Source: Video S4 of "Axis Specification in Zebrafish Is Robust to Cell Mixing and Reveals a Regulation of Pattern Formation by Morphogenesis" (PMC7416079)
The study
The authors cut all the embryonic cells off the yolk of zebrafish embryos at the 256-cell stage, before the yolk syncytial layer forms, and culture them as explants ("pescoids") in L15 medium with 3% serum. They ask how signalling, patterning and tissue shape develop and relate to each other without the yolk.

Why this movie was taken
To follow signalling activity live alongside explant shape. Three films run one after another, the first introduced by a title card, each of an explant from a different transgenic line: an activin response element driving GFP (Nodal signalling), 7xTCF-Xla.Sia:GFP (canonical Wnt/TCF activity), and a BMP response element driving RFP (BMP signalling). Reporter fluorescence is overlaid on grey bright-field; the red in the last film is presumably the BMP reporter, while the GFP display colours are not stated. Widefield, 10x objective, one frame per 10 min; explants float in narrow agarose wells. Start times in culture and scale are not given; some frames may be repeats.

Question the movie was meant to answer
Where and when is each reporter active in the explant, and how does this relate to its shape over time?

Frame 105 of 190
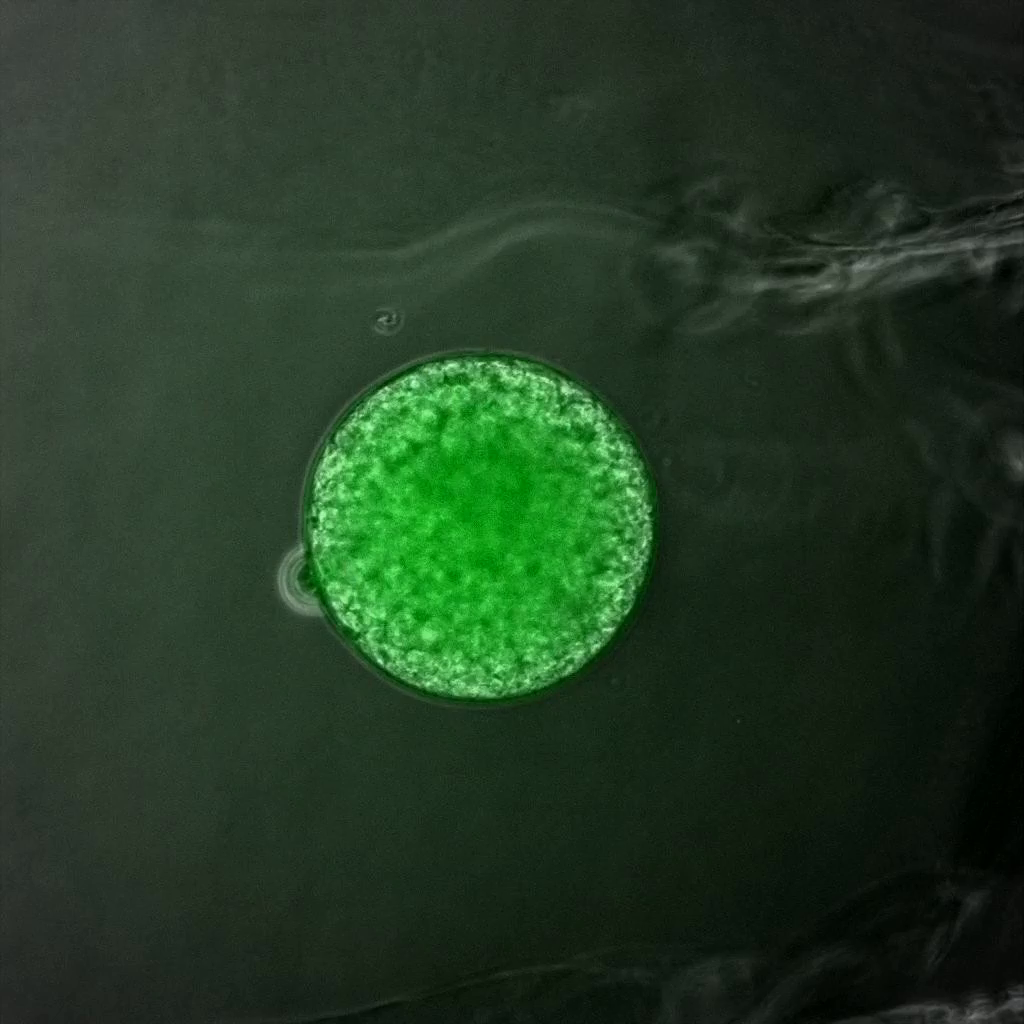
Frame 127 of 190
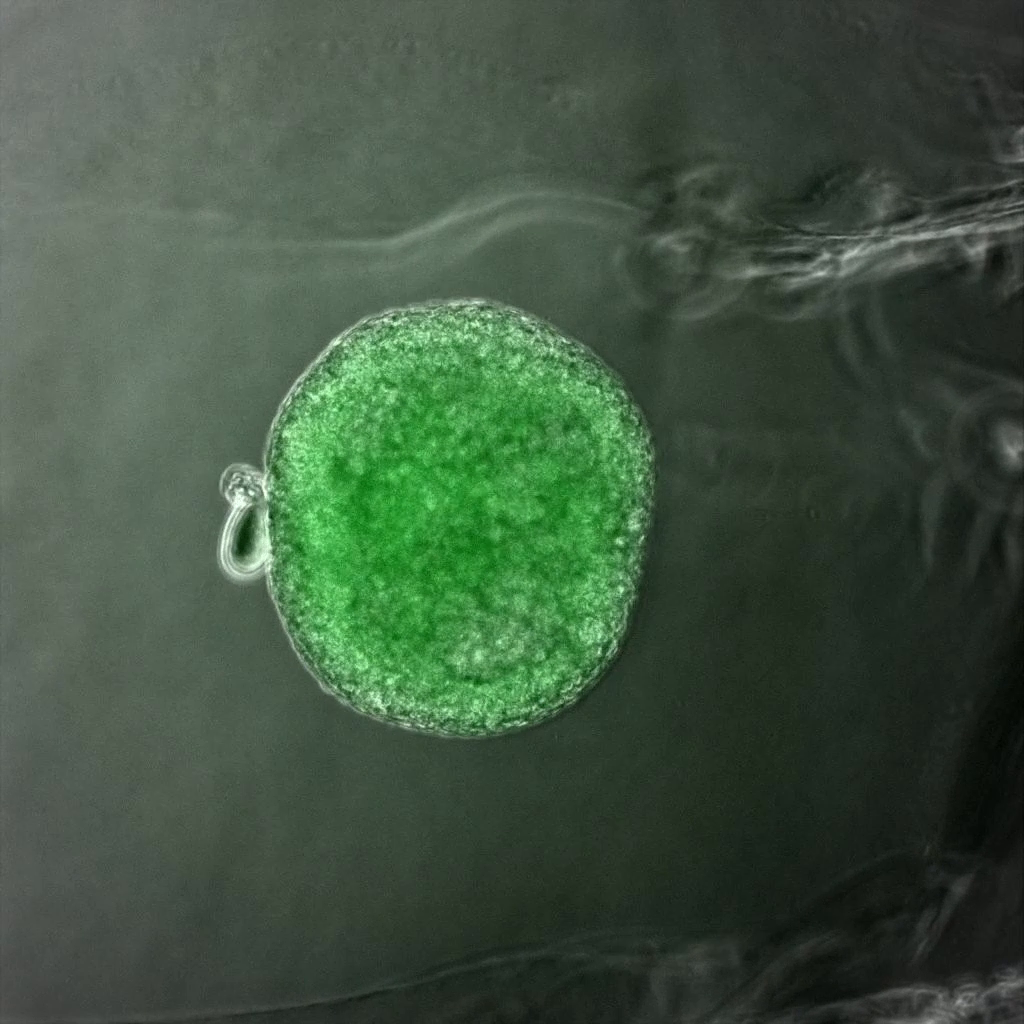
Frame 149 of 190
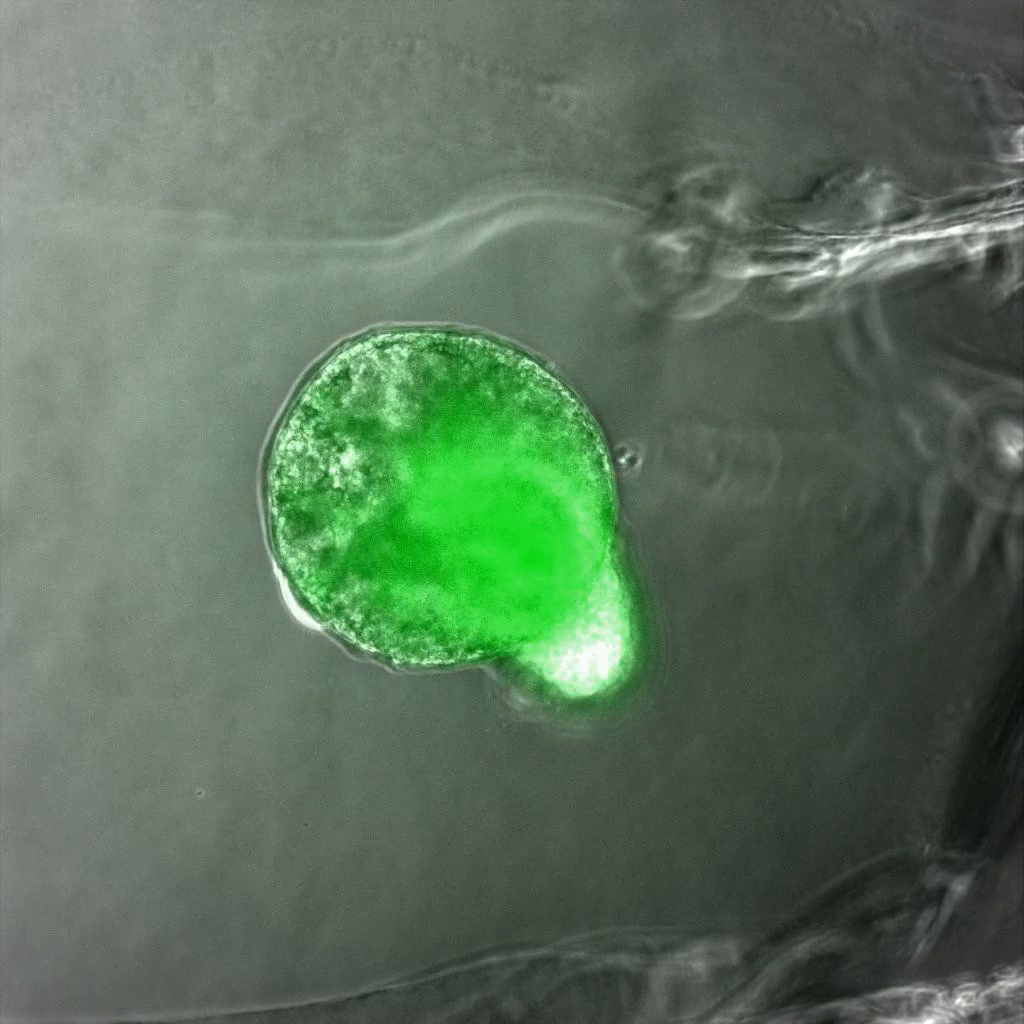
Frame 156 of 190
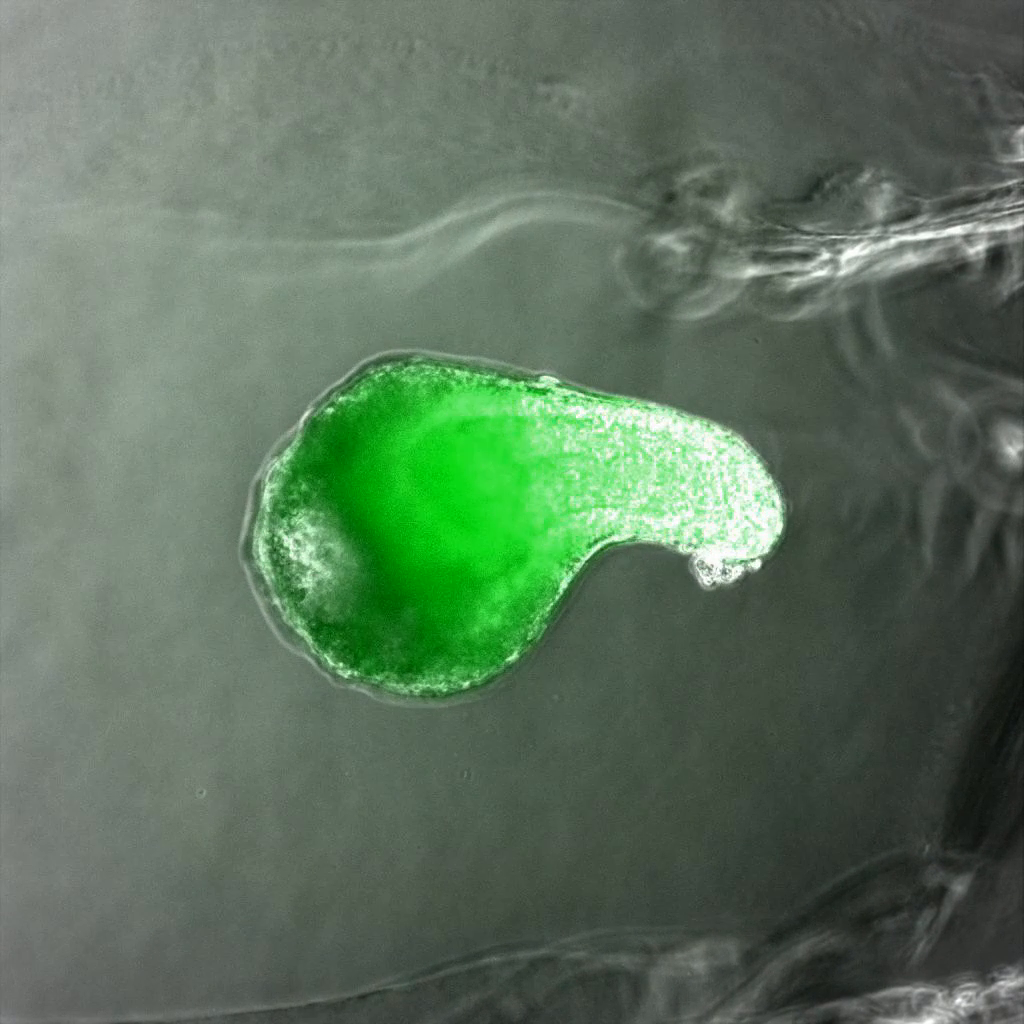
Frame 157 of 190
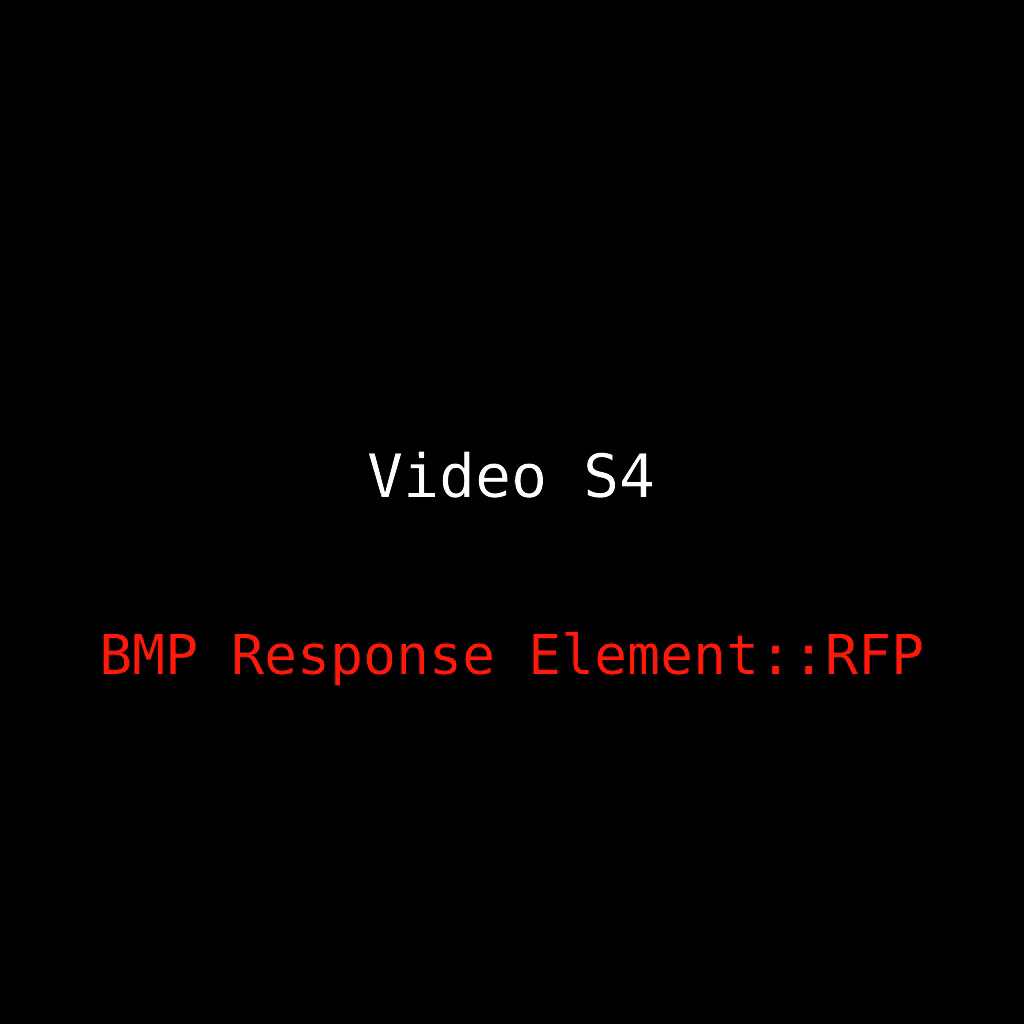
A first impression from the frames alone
The ringed Wnt-active core may be an outgrowth already forming and seen end-on. Seen: by 136-141 a round dark core is surrounded by a paler concentric shell. At 146-149 a blurred GFP haze extends past the outline where the nub emerges, and at 152 a much longer lobe is suddenly in profile. Inference: the lobe may first have pointed along the optical axis, so the ring could be its foreshortened outline. That would weaken the reading that Wnt asymmetry comes about 110 min before outgrowth. The rival view is that the core is a real internal mass, since a GFP-rich core remains in the body at 152-156.

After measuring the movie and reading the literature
Ring around Wnt core probably not hidden outgrowth
In the single Wnt-reporter explant filmed, the pale ring around the Wnt-active core is a transmitted-light feature that stays in the body after the outgrowth appears beside it, so it is probably not an outgrowth already present and seen end-on, although without depth images this cannot be ruled out and the young outgrowth was somewhat out of focus.

First, what is missing: the question needs optical sections of this one explant at the ring stage, and none exist. My substitutes are indirect, and some went against me.

The question is whether the dark core with a pale ring, seen before the Wnt-reporter explant grows its lobe, is that lobe pointing along the line of sight. If so, Wnt activity would not really become lopsided before shape does.

The ring is real but belongs to the transmitted-light image. With grey and green separated, bright-field shows a dark core and pale crescent on the future outgrowth flank, while GFP falls smoothly through the crescent before the nub appears. The GFP haze outside the outline is real: hinted at 144, clear from 145, and confined to that flank. The 'sudden' long lobe is not: frames 150-151, not among the stills, show steady growth, and the 151-152 step in long axis (18.5 px) matches its predecessors. What is abrupt is a 40-degree change of direction, with a roll or refocus.

Two results speak against an end-on lobe. Core and crescent remain in the body in 147-150 beside a separate nub. Bringing the lobe into profile adds no length beyond growth, which, taking 152 as flat, limits tilt at 151 to about 15 degrees. Erasing an 80-minute lead would need about 60 degrees at ring stage, then a large roll.

Against me: ring and mature lobe have similar widths; the lobe was out of focus until 152; long-lag texture is too weak to exclude a slow roll; growth looks slower in profile; and whether the nub starts narrow depends on threshold, being already broad in the haze at 146. I therefore put the end-on reading at 0.15. A nub starting 10-30 minutes before it cleared the outline is plausible.

The simplest reading is a dense, reporter-rich internal mass near the future pole (0.65, inferred; cause untested). GFP offset exceeds its baseline from frame 132 and is more than double it by 137, against a nub at 145-146: about 80-140 minutes, though thickness may contribute. Signal before bulge was also measured in one ARE explant (about 50-60 minutes) and seen by eye in one Tbx16 explant. The ring was seen in none of four other explants, by eye only; my automated score was non-specific.

The paper passages read do not discuss ring or viewing angle; Fig 4T shows one-sided TCF::GFP in a near-round blebbistatin explant. Later work scored extension onset on 3D reconstructions.

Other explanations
A. Lobe already formed and seen end-on in 136-144 (first reader), 0.15. For: points a-e above and the non-matching texture at 151-152. Against: ring and nub coexist, no length jump, no GFP ring before the nub. Hiding 68 px needs 45 degrees of tilt and 165 px needs 60 degrees; about 60 is what would erase an 80 min lead at 20 px/frame.
B. Mild tilt: nub began perhaps 10-30 min before it cleared the outline. For: haze from 144-145 and defocus. Add-on to the best reading, not exclusive; about 0.5. Shortens but does not remove the lead.
C. Outline shrinkage (120,958 to 98,524 px2, frames 128-145) as tissue piling up along the optical axis into a hidden lobe: counted within A. It mirrors an earlier spread from 92,161 px2 (frame 113), so spreading then re-rounding suffices.
D. Ring is a defocus or phase fringe of the dense core: 0.2. Not excluded; also defeats A.
E. GFP asymmetry reflects thickness, not concentration: not separable in widefield; applies whichever of the above holds.

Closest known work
PMC7416079 (source, opened) is nearest: same explants, TCF polarity in a near-round blebbistatin explant (Fig 4T); ring and viewing angle not discussed in passages read. PMC10911127 (opened, passages): scores explant extension onset on 3D reconstructions over more than three frames, which would avoid end-on error; Nodal/BMP. PMC7190352 (opened, passages): beta-catenin-positive nuclei 30 min after explanting; fixed stains. PMC5702072 (opened, passages): mouse gastruloids with an early polarised TCF/LEF reporter. Left as new: only the description of a bright-field ring in one explant, which carries no established biology.

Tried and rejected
Grid patch tracking: coherent clockwise turning in 130-136 but many shifts at the search limit; qualitative only. Coarse rotation matching: 35 degrees at 151-152, c 0.76, dominated by shading; the high-pass test gave c 0.15, so no claim of pure in-plane rotation. A check returned nothing. Long-lag texture too weak to exclude a slow roll. Nub narrow-start: threshold-dependent, dropped as evidence. Automated ring score: fired on 56 of 72 rays at ringless frame 127 and 55-62 of 72 in the ARE film, so non-specific and discarded. Tbx16 segmentation failed twice. ARE outline after about frame 74 degraded and not used.

